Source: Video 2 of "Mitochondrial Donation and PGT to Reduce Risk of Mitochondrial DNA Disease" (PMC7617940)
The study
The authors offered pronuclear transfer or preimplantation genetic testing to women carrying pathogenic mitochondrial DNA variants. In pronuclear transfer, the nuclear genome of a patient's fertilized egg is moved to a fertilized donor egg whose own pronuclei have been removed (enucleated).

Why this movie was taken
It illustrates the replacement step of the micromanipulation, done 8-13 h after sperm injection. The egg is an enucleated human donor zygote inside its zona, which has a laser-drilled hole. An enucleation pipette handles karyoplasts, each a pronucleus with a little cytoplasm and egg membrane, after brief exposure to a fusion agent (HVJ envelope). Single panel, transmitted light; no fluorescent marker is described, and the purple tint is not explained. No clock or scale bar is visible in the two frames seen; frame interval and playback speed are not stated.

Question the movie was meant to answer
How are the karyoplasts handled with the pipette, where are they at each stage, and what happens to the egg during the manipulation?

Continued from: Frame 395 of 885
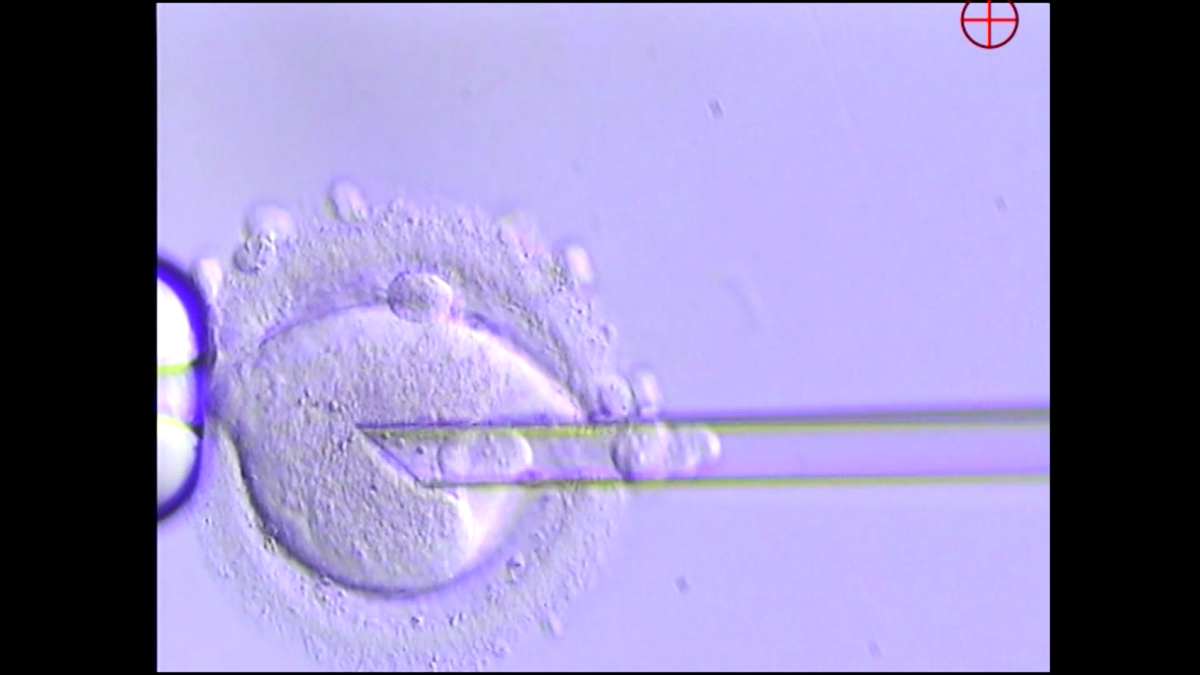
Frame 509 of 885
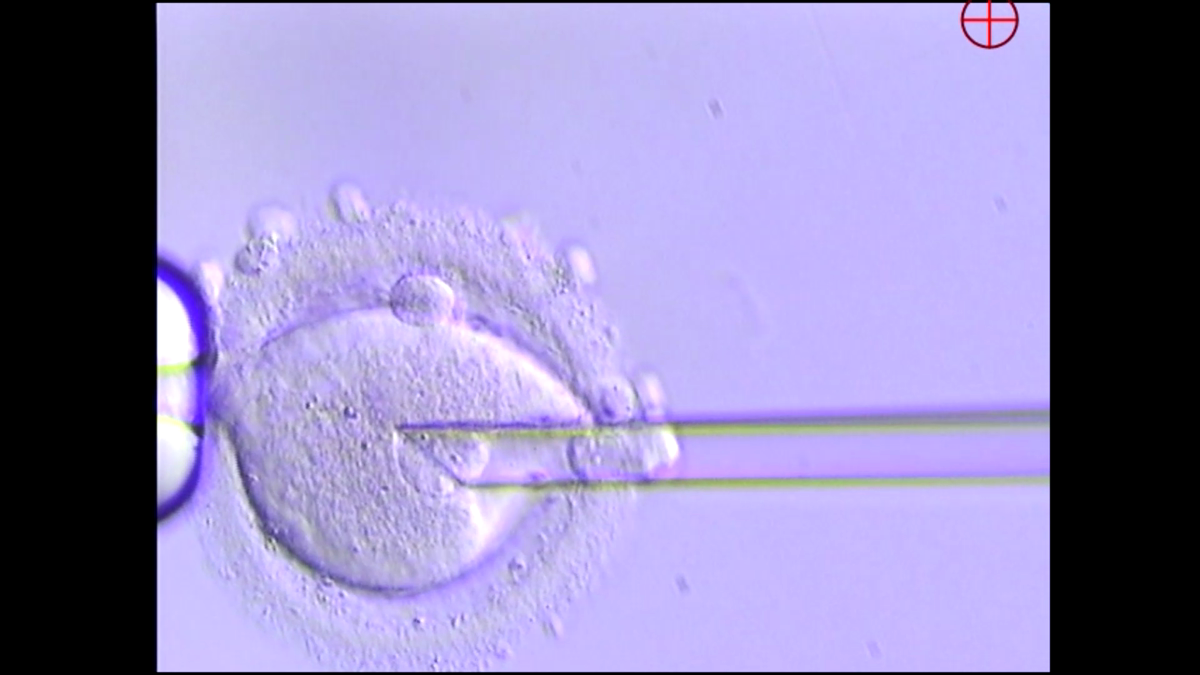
The first patient karyoplast is now being delivered, and its leading part appears to pass out of the bevel into a pocket in the donor egg. While the pipette holds still, both karyoplasts slide steadily toward its tip, most likely under gentle fluid pressure. The pipette then backs out a short way, carrying both with it, and their slide toward the tip resumes once it stops. The retreat probably opens space for the emerging karyoplast.

A rounded contour now bulges beyond the bevel. It is probably the karyoplast's front, the wall of the pocket around it, or the two pressed together. A pocket that outlasts the pipette's retreat supports an infolded membrane over a puncture, and would give broad contact for HVJ-mediated fusion. The karyoplast's rear edge stays distinct, and no fusion is visible.

The second karyoplast follows at a nearly constant spacing and has largely entered the zona opening. Its dark, rounded front slides along the bore, so that outline belongs to the karyoplast. A separate bright rim outside the zona stays nearly in place as the karyoplast slides past it, so that one is most likely the edge of the herniated bulb. The cytoplasm beyond the pocket barely moves and does not visibly leak.

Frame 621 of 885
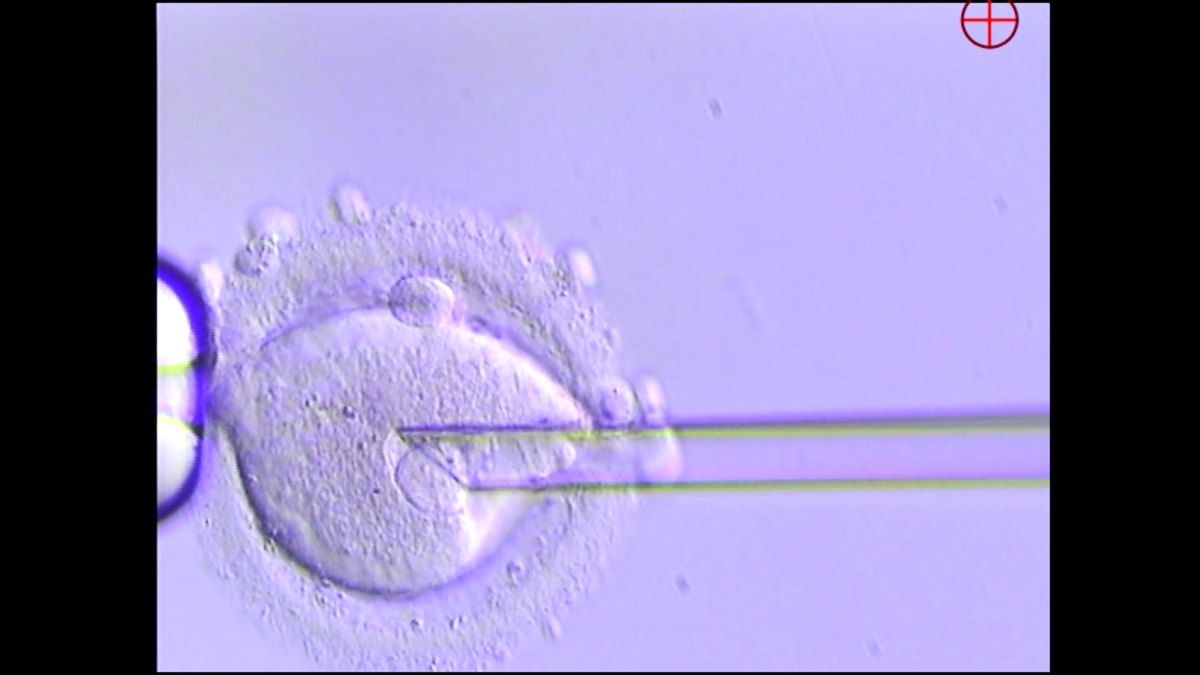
The first patient karyoplast is now mostly outside the bore, seated in the donor egg's surface pocket. Its rear edge slides closer to the bevel early in the interval, then stalls with a small lobe still inside, while a smooth, rounded contour persists just beyond the opening. The contour is probably the karyoplast and pocket wall pressed together. HVJ envelope on the karyoplast would now have close membrane contact in which to act, but the contour cannot show whether the outer membranes have merged, because a pronuclear envelope would remain visible either way.

The second karyoplast slides steadily down the bore, most likely under continued gentle pressure, until its front comes up behind the lobe near the bevel. The fluid gap closes, so the two may now touch, but no merger is visible. It stays whole, with its narrower lobe trailing.

As it moves inward, it leaves a rounded outline across the shaft outside the zona. This is most likely the herniated bulb, which shows that overlap had hidden part of it. What is visible is still smaller than the original bulb, so some drainage remains likely. The pipette and the rest of the cytoplast barely move, and no leakage is visible.

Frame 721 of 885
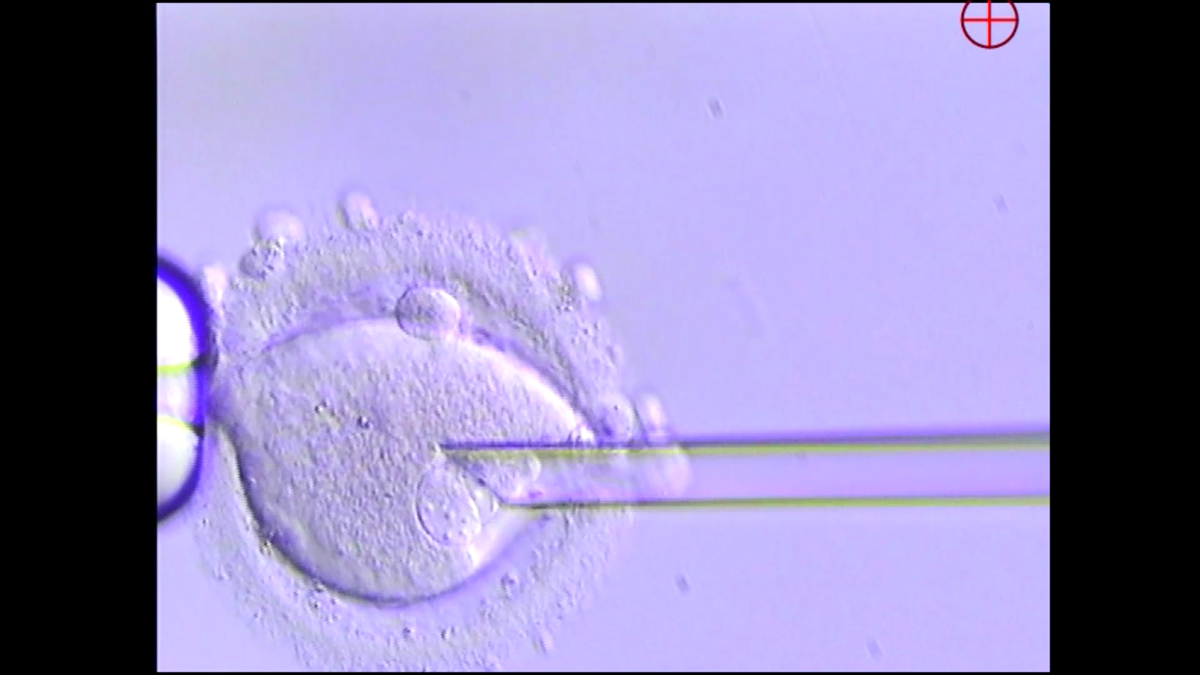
The first patient karyoplast is now deposited in the donor egg's pocket: a nearly complete rounded body sits beyond the bevel, and several small internal bodies are visible again, probably nucleolar precursors. This supports reading the earlier contour as the karyoplast and not just the pocket wall. The small lobe that had stalled inside the bevel can no longer be told apart there once the second karyoplast comes up behind it, so the second has probably pushed it out. The body's persistence does not show whether fusion has begun.

The second karyoplast is being delivered behind it. Its rear edge slides slowly toward the tip while the pipette holds still, probably under continued gentle pressure. The pipette then backs out and sideways quite quickly, making room while the rear keeps gaining on the bevel. Its front probably now presses against the first karyoplast, but their boundary is hard to trace.

Granular cytoplasm occupies the space the tip leaves, without visible leakage, as expected of a soft cortex relaxing. The zona and probable polar body turn slightly with the pipette.

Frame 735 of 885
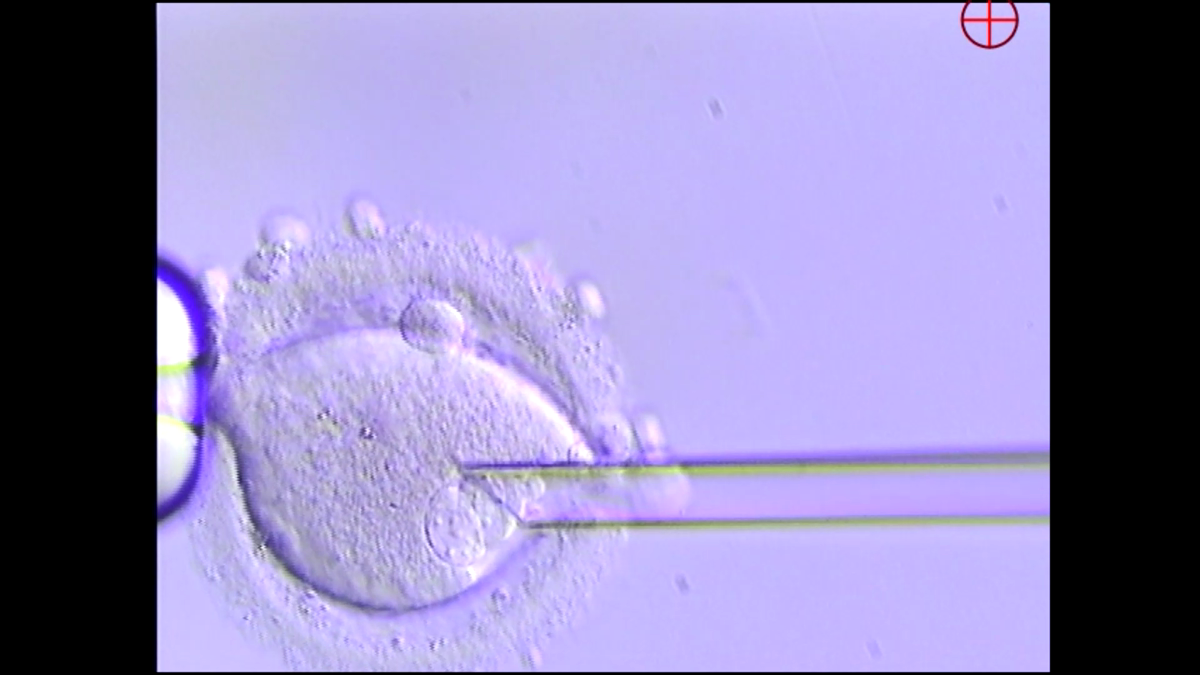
The patient's karyoplasts are being left in the donor egg as the pipette withdraws: its bevel backs outward and sideways in short steps, while the first karyoplast follows much less of the outward movement. It stays beside the bevel, rounded, with its small internal bodies still clear. The pocket and surrounding cytoplasm probably hold it in place, and any adhesion promoted by HVJ envelope would help, but neither adhesion nor fusion can be seen.

The second karyoplast's rear lobe barely moves outward as the bore slides back past it, so the rear now lies closer to the bevel. Most of this gain therefore comes from withdrawing the pipette, perhaps with gentle pressure keeping the karyoplast from being drawn back. Its rear remains within the opening, so delivery is incomplete.

The zona and polar body turn about the holder with the sideways movement, carrying the cytoplast and its contents along. Cytoplasm fills in behind the retreating tip, without visible leakage.

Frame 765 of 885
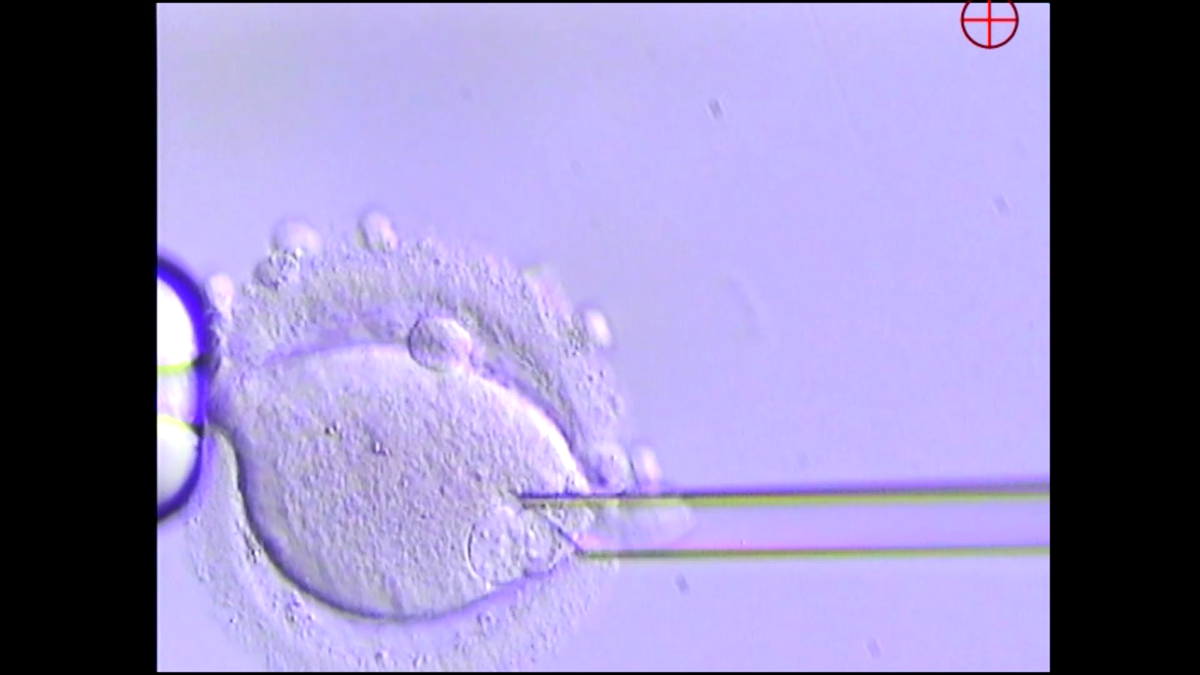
The second patient karyoplast now appears largely out of the bore. A rounded body with small internal bodies, probably nucleolar precursors, lies beside the first karyoplast just beyond the bevel. The two outlines touch or overlap, so merger cannot be judged. The second's narrow rear lobe can still be seen just inside the bevel, so its release is not complete.

The pipette first shifts mostly sideways, then withdraws faster. This time the first karyoplast follows most of the outward movement, travelling much farther than the nearby cytoplasmic granules. The earlier idea that the pocket was holding it in place therefore applied only to the first steps of withdrawal. The pocket is probably becoming shallower as the soft cortex recoils, although adhesion to the second karyoplast or slight suction could also pull it. This movement toward the egg margin fits karyoplasts lying in a surface infolding, but does not establish whether fusion has begun.

Granular cytoplasm again closes in behind the tip without visible leakage, and the egg tilts with the sideways shift.

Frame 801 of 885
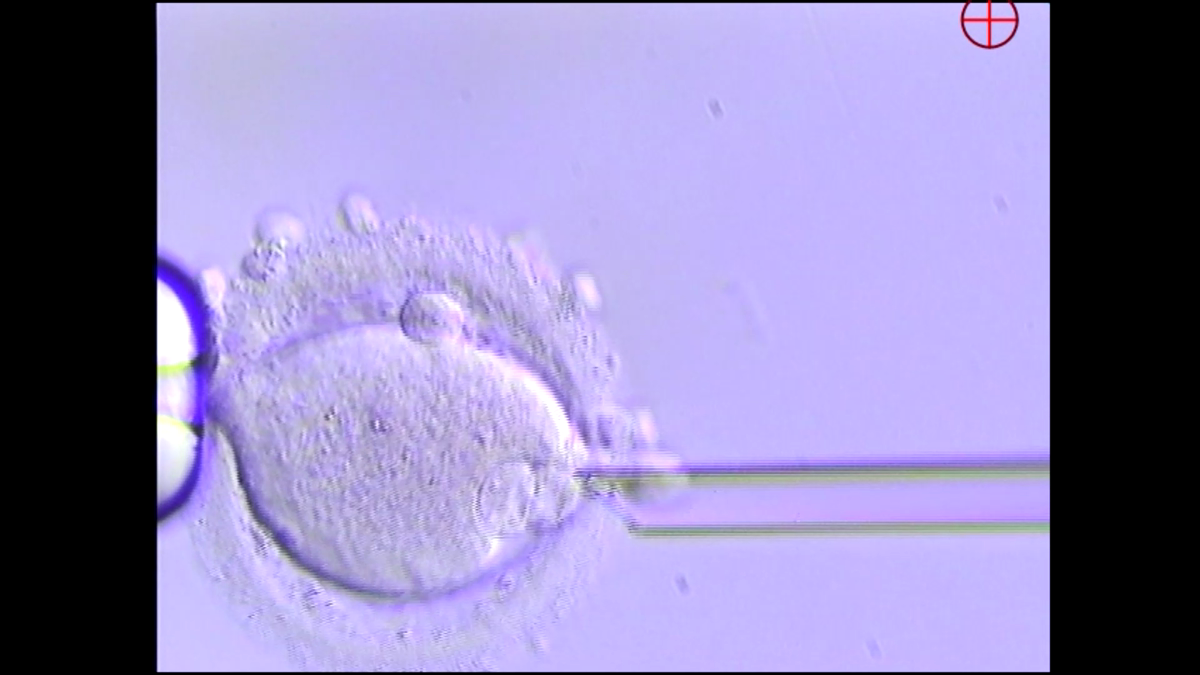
Both patient karyoplasts now stay in the donor egg as the pipette leaves, so the two parental pronuclei have probably been delivered. The bevel backs out in steps to the egg margin at the zona opening, while the first karyoplast moves outward only slightly. The second lies beside it, between it and the margin. Its narrow rear lobe stays just inside the bevel for most of this withdrawal, then is lost from view, leaving only small fragments at the tip. The lobe may have rejoined the karyoplast or broken up, which would leave a little patient cytoplasm behind. No karyoplast outline remains in the bore. Because neither is dragged out with the tip, the suction or adhesion considered earlier now seems too weak to hold them.

The soft cytoplast closes in as the tip withdraws, probably holding the karyoplasts in a shallow pocket just inside its surface. That would press their membranes against the egg's, as HVJ-mediated fusion requires. Their outlines still touch or overlap, and interlacing blurs them, so neither fusion nor pocket closure can be judged.

Late sideways movement tilts the whole egg about its holder, carrying the karyoplasts along without visible leakage. The herniated bulb still overlies the shaft.

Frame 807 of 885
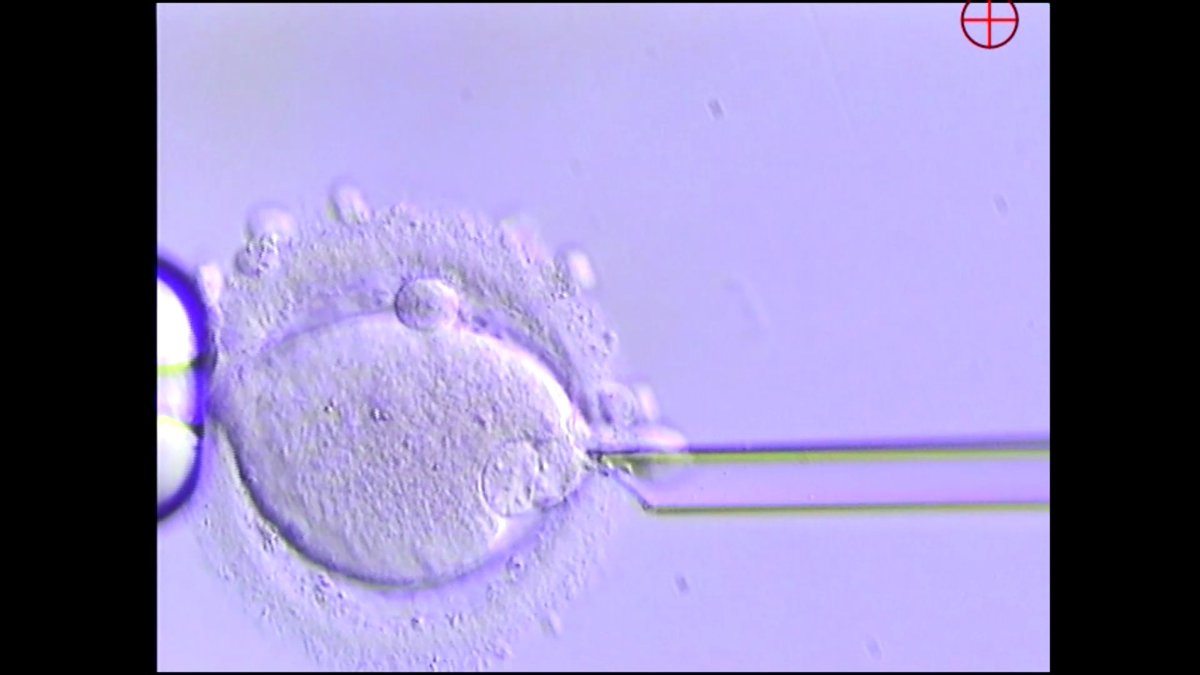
The donor egg now retains both patient karyoplasts under its zona. As the pipette finishes its sideways move, the zona, probable polar body and cytoplast turn together about the holder, and the karyoplasts move about as far as this turn predicts. They neither lag behind the nearby granules nor slip toward the pipette, so the cytoplast is probably gripping them in its surface recess. Most of the turn comes early; the egg then nearly stops.

With motion blur gone, the first karyoplast shows a smooth rounded outline and several internal bodies, and the smaller outline of the second lies against it near the egg margin. Both therefore appear to have survived release. Neither outline disappears, but a pronuclear envelope would persist after fusion, so fusion remains undecided.

The pipette also backs out slightly while the herniated bulb stays with the egg, which suggests that the bulb is tethered to the cytoplast and not stuck to the glass. No cytoplasm visibly leaks.

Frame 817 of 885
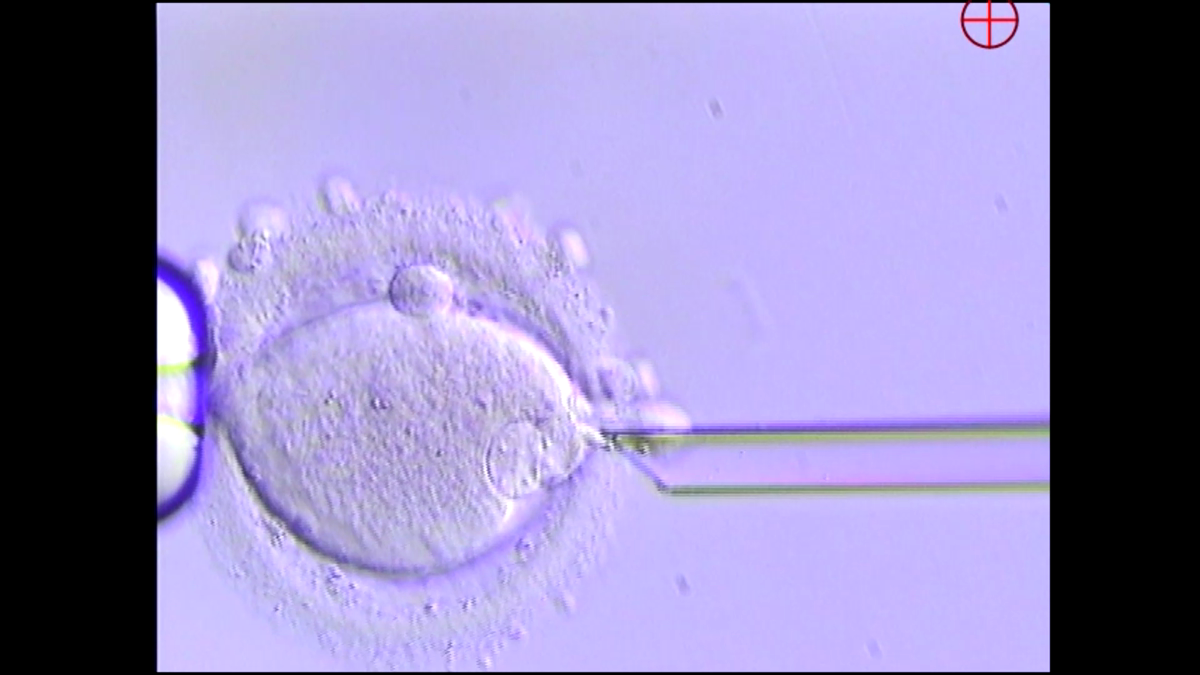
The donor egg keeps both patient karyoplasts as the pipette comes free of the cytoplast. The bevel backs out gradually until its point lies just beyond the egg margin, while no karyoplast follows it into the bore. Separation from the pipette therefore now looks complete for the karyoplast bodies, although they may still occupy a surface pocket.

The egg margin narrows to a short, pale point that reaches the small fragments at the bevel. This may be the neck to the herniated bulb, exposed as the tip leaves, or a strand of membrane or cytoplasm drawn out by the glass; the overlap at the bevel prevents a choice. The bulb again stays with the egg as the shaft slides past, which supports a tether.

A sideways step, followed by slower movement, turns the zona, probable polar body, cytoplast and karyoplasts together about the holder, so the pipette still bears on the opening. The karyoplasts keep their positions within the granular cytoplasm, their rounded outlines and internal bodies. No leakage appears, and fusion remains undecided.

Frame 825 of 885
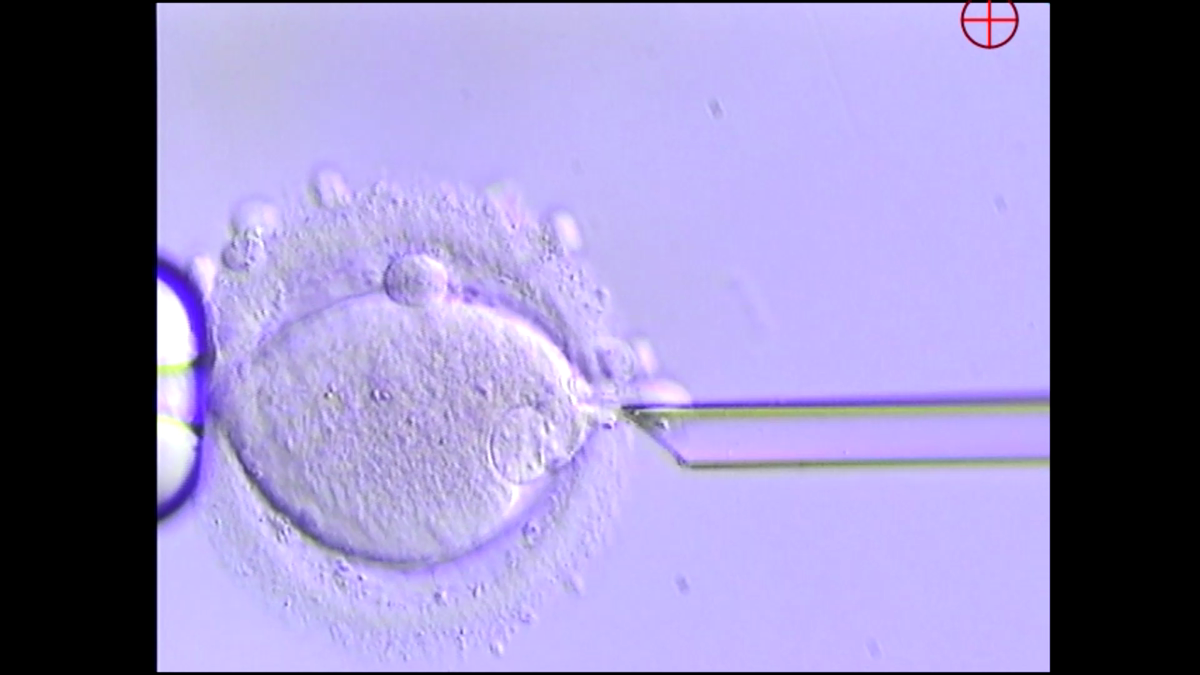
The donor egg is left holding both patient karyoplasts as the pipette moves farther from its surface and clears most of the zona opening. The retreat starts slowly, then speeds up with a sideways step. Neither karyoplast follows the tip outward; both shift mainly with the egg as it turns about the holder, so the recess still appears to retain them. The first keeps its rounded outline and internal bodies, and the second remains against it at the egg margin.

The pale point seen earlier is now a short strand, with a small dark-edged piece on it, toward the herniated bulb. The piece keeps nearly the same distance from the egg margin while the glass retreats past it, which favours material on the bulb's neck over a thread stretching with the pipette, although a fine link to the glass cannot be excluded. It could be a shed fragment of the second karyoplast's rear lobe or donor cytoplasm. A few other granules travel with the bevel, probably adhering cytoplasmic fragments, with no karyoplast among them. The cytoplast does not visibly leak, but membrane fusion remains unresolved.

